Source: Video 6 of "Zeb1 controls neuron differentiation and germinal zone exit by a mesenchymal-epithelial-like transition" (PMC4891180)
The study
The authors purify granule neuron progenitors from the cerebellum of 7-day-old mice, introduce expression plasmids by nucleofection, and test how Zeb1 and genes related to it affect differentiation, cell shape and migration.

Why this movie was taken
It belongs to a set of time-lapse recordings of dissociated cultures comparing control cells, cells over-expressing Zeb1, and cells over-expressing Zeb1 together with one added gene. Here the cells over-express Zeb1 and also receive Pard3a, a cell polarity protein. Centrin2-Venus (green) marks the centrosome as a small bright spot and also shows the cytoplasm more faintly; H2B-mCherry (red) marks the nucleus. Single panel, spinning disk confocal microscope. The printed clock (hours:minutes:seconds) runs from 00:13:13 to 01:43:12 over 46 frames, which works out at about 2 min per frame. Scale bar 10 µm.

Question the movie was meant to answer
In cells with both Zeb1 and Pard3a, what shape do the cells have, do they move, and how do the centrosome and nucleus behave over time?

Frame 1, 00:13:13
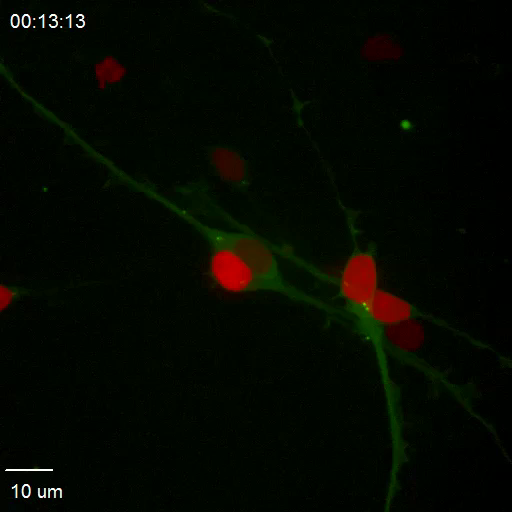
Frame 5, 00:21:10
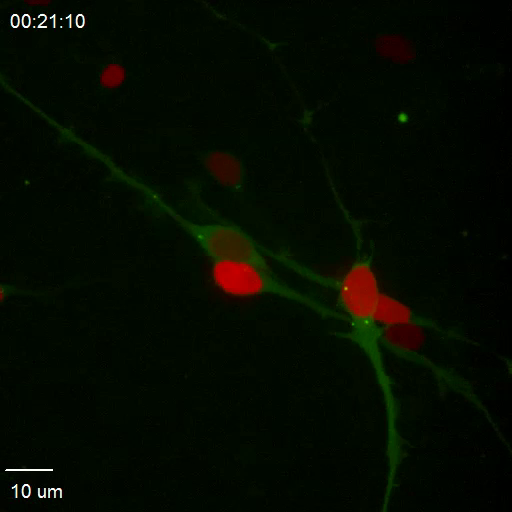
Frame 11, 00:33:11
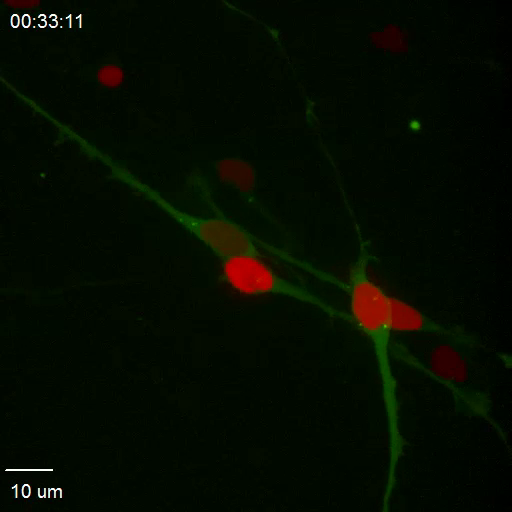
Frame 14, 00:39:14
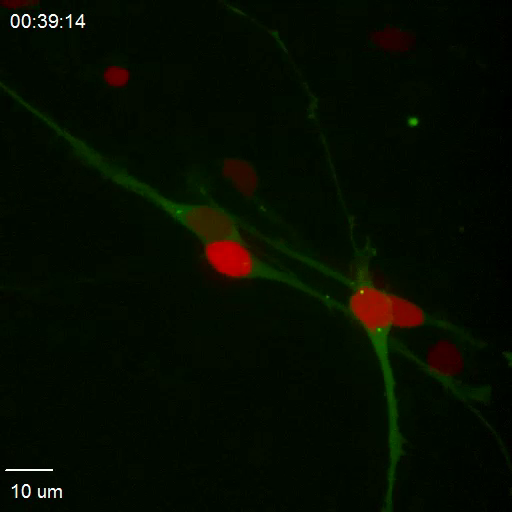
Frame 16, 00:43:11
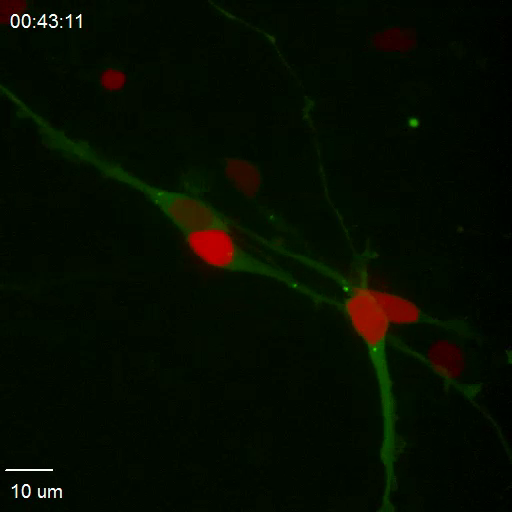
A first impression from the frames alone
Two centrin spots in one neuron part, rejoin and finally sit at opposite ends of the nucleus. Seen: two spots lie along the leading process about 9-13 µm apart early (00:13-00:21), come close together by about 00:31-00:33, are near each other at the nuclear front at 01:01, and from about 01:17-01:31 one stays in front while the other sits behind the nucleus in the neck. The nucleus keeps an interphase look. Inference: a long-lived pair that repeatedly separates and rejoins could be split mother and daughter centrioles, or two duplicated centrosomes in a cell that has not left the cycle, which matters because high Zeb1 is thought to favour the progenitor state. A bipolar pair around the nucleus would also pull it both ways, which could explain the late slip backward. Centrin overexpression particles remain possible.

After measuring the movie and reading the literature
Two centrin spots straddle a migrating neuron's nucleus
A young cerebellar neuron carries two dots of a centrosome marker that drift apart, come close and end on opposite sides of its nucleus, but one control neuron and one Zeb1-only cell picked from other movies do much the same, and nothing in the films shows what the second dot is.

No marker in these films says what a centrin spot is, and no test of cause could be run. What follows is a description of three cells.

A migrating granule neuron is usually described as sending one centrosome into its leading process and then drawing the nucleus after it. In the dim neuron of the central pair a bright centrin spot does stay 6-10 µm ahead of the nuclear centre in 46 of 46 frames. A second, dimmer spot, scored in 40 of 46, ranges widely. It begins up to 13.4 µm further out, lies close to the first through most of f8-21, moves ahead by about 6 µm at f22-24, comes back, and in all of f33-46 lies over or behind the nucleus, up to 15.4 µm from its partner. The first reader's description is right.

Several measurements weaken the story told about it. The second spot jumps 7-8.5 µm between two pairs of frames, so one continuous body is inferred. When it vanishes, the main spot gains less light than the missing spot had, so some disappearances may be loss of focus. The main spot itself sometimes looks double, leaving room for three bodies.

The other films decide the question of cause in part. In an isolated control neuron of Video 3 a second spot stands out in 37 of 46 frames, over 5 µm away in 16 and on the opposite side of the nuclear centre in 15. One Zeb1-only cell in Video 4 keeps two spots mostly 2-6.5 µm apart. Neither Zeb1 nor Pard3a is therefore required. These cells were picked because they show two spots; two other control cells show one in most frames, so no frequency follows. The tug-of-war idea is not supported, because the touching neighbour moves back in the same frames.

Separated mother and daughter centrioles remain the likeliest reading, at about 45%. An extra focus from overexpressed Centrin2-Venus is close behind: the second spot is dim, the main one may already be a pair, in the control cell as well (f3), and tagged centrin is known to make such foci.

The source paper calls the movie typical two-stroke nucleokinesis and plots no centrosome number in the figures viewed, including the fixed Zeb1+Pard3 cells of Figure 7-figure supplement 1. Isolated mother centrioles and rear centrosomes are described in interneurons, and splitting since 2005 in a paper I could not open. What may be new is only the live tracking in single granule neurons. A mother-centriole marker with Centrin2, at low expression, would settle it.

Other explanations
1. Extra centrin focus caused by Centrin2-Venus overexpression (about 33%). For: B dimmer than A; A possibly already double in this cell and in the control; the probe is expressed in every condition; ectopic GFP-centrin 1 or 2 is reported to make foci (PMC3698172). Against: a single long-lived compact spot, and near-equal spots in the Zeb1-only cell. Not excluded.
2. Duplicated centrosomes, each possibly a pair, in a cycling cell (about 10%). For: A may be double; Figure 5 gives 34.0% Ki67+ in Zeb1+Pard3a against 16.3% in control. Against: B is dim and round, the nucleus stays in interphase, and a neurite-bearing control cell shows the same. Not tested by any marker.
3. B belongs to a neighbour for part of the film, or the rear spot is a different body from the early front spot (about 12%). For: overlapping neurites, jumps of 7-8.5 µm. Against: B lies on the rim of and over the dim nucleus in f33-39 and inside the dim cell's own process early; this cannot explain the isolated control cell.
4. Noise or compression: rejected. B's filtered peak is mostly 20-40 against texture of about 10-18.
Two-way pull as cause of the backward slip: not supported, because the touching neighbour moves the same way.

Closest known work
Nearest paper opened: PMC4522564 (by keyword), MGE interneurons. By electron microscopy the mother centriole was 'sometimes accompanied by a daughter centriole' and 'most often ... isolated'; the centrosome lay at the nuclear rear in about 30% of cells on N-cadherin and moved front to rear without cadherin. Same: separated centrioles and front-rear positions. Left as new: two centrin bodies tracked live in single cerebellar granule neurons, on opposite sides of the nucleus.
Not opened: Bellion et al. 2005, PMC6724882 (tried, not in the open collection), known by title only: centrosome splitting in tangentially migrating neurons. It may contain more of this than I could check.
PMC4289176 (same group, by keyword): speaks of the Centrin2-labelled daughter centriole and follows the mother with PACT/Arl13b in granule neurons; separation of the two is not given in the passages read.
PMC5331215 (by keyword): Centrin2-Venus granule neuron movies; no second focus in the passages read.
PMC3698172 (by keyword): extra centrin foci in cell lines.
PMC4441491 (by keyword): RPE1 cells without centrosome linker average 2.5 µm separation, above 8 µm when microtubules are perturbed.

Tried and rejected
Noise and repeated frames (rejected). Zeb1 plus Pard3a as a required cause (rejected by one control and one Zeb1-only cell). Rear spot pulling the nucleus back (not supported). Complete merging whenever B vanishes (flux gain too small). First control tracks were faulty: a check often picked membrane texture and a check started off the nucleus; both are replaced for Video 3 by a check. In Video 4, f1 (9.2 µm) is a false second peak outside the cell and is not used. Rates per condition were not attempted because overlapping neurites make ownership unsafe.

